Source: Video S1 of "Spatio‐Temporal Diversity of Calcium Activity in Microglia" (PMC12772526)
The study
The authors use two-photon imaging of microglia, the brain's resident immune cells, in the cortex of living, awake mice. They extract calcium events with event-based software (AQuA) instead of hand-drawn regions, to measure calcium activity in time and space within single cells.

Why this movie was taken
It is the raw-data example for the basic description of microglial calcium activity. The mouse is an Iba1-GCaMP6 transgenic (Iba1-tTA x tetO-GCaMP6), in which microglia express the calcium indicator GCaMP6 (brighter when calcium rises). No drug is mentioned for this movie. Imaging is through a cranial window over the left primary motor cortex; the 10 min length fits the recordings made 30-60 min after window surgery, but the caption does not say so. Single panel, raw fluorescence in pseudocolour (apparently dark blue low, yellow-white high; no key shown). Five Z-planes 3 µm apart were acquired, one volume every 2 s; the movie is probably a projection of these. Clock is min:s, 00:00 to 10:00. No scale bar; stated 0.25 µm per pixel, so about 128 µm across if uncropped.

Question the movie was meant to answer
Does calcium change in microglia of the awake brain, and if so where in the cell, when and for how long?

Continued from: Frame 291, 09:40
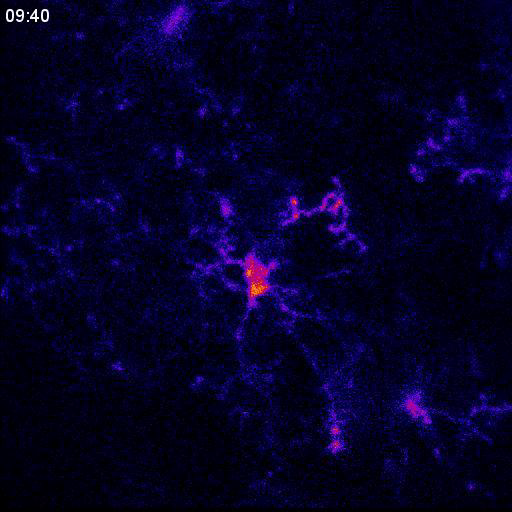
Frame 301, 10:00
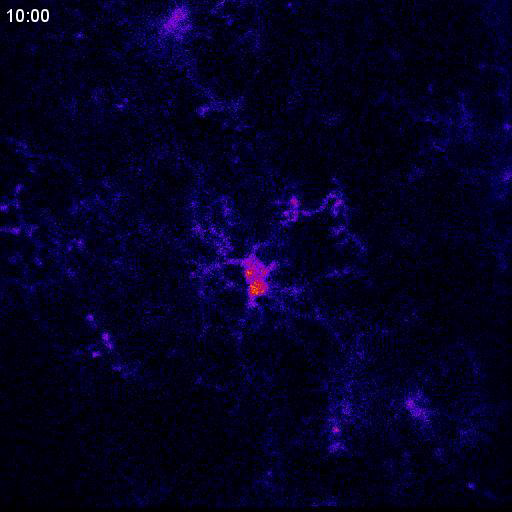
The central microglial cell ends the recording with its soma on a lower, steady calcium level, so removal probably again balances residual release or entry. GCaMP6 in the soma falls by 09:44-09:46 and then barely changes through 10:00. The hooked branch stays high until 09:46, then its loop, link and outer twig dim, while its inner node clears most slowly, as if release lasted longer there.

The beaded branch extends its signal toward the central cell at 09:44, then fades by 09:50. At 09:54 the thread reaches this cell's lower-right process, so the branch probably belongs to it.

The upper-right branches and the lower-right neighbour's soma and process clear from about 09:46-09:50, whereas the left neighbour's arbor brightens by 09:50, peaks near 09:56 and fades. A row of spots below it appears by 09:54 and persists. A focus tilt could exaggerate this contrast, but hardly produce the left arbor's brief rise.

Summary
Microglia in the awake motor cortex generate calcium signals without any mentioned drug, both in single branches and across much of a cell. Release from ER stores or entry probably raises calcium, and pumps remove it. The central cell's soma starts high and falls by 00:34. Its upper process then acts almost alone (00:40-01:02), but at 02:28-02:50 that process leads a somatic rise lasting until about 03:20. Further somatic rises at 03:44, 05:30-05:58 and 07:14 alternate with branch activity, such as the upper hot spot around 04:20-05:04. The broadest event starts at 08:14-08:20, peaks near 08:46 and clears through 09:20, with distal branches active after the soma declines. By 10:00 the soma is low and steady while the hooked branch is still clearing. Neighbouring cells fire on their own schedules. Branches reappear along the same paths, so calcium changes, not growth, explain most of the flicker, although focus shifts affect some twigs.

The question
Yes: calcium changes in both soma and processes, and the movie answers this clearly. Branches act alone at 00:40-01:02 and 09:24-09:46; soma and arbor rise together at 01:54-02:08 and 08:20-08:46. Activity recurs throughout the ten minutes without an obvious common rhythm. Branch events range from flashes of about 4 s to roughly 30 s, whereas the larger central somatic rises last about 20-65 s at half height; the top soma's 07:02-07:12 surge is briefer. Exact frequencies and order are only partly answered: frames come every 2 s, baselines shift, branch ownership is uncertain and projection hides depth. One recording cannot show how typical this is, or that surgery and behaviour play no part; in other awake mice, microglial processes were more active soon after window surgery than a month later [PMC7402678].

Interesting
1. Branches fire in either direction. The left arbor lights inward from its tuft or outer twig at 03:31-03:42 and 05:40-05:48, but outward to that twig at 01:53-02:06 and 08:20-08:33. The hooked branch is distal-first at 03:31-03:52 and inner-first at 05:30-05:48, near 2 µm/s. Confidence is high for the order, low for its cause; simultaneous imaging of extracellular ATP and calcium, with local uncaging of IP3 at either end, would separate relay from successive external inputs.

2. Distal hot spots outlast the soma at 07:32-07:56 and 08:58-09:20, and even rise as it falls, at 07:34-07:38 and up to 09:16. That favours continued local release or entry over slow removal. Confidence is high for the lag, moderate for its cause. Store-operated entry exists in a microglial cell line [PMC5083710]; blocking it, or deleting IP3 receptors in microglia, could test this.

3. The soma's lower half stays brightest, and by 07:56 and 10:00 it and a small upper spot stand out at low signal. These could be cytoplasm beside the nucleus, lasting local calcium or autofluorescent lysosomes. I am confident of the pattern, not its cause; a nuclear marker, a calcium-insensitive reference and GCaMP-negative controls would tell.

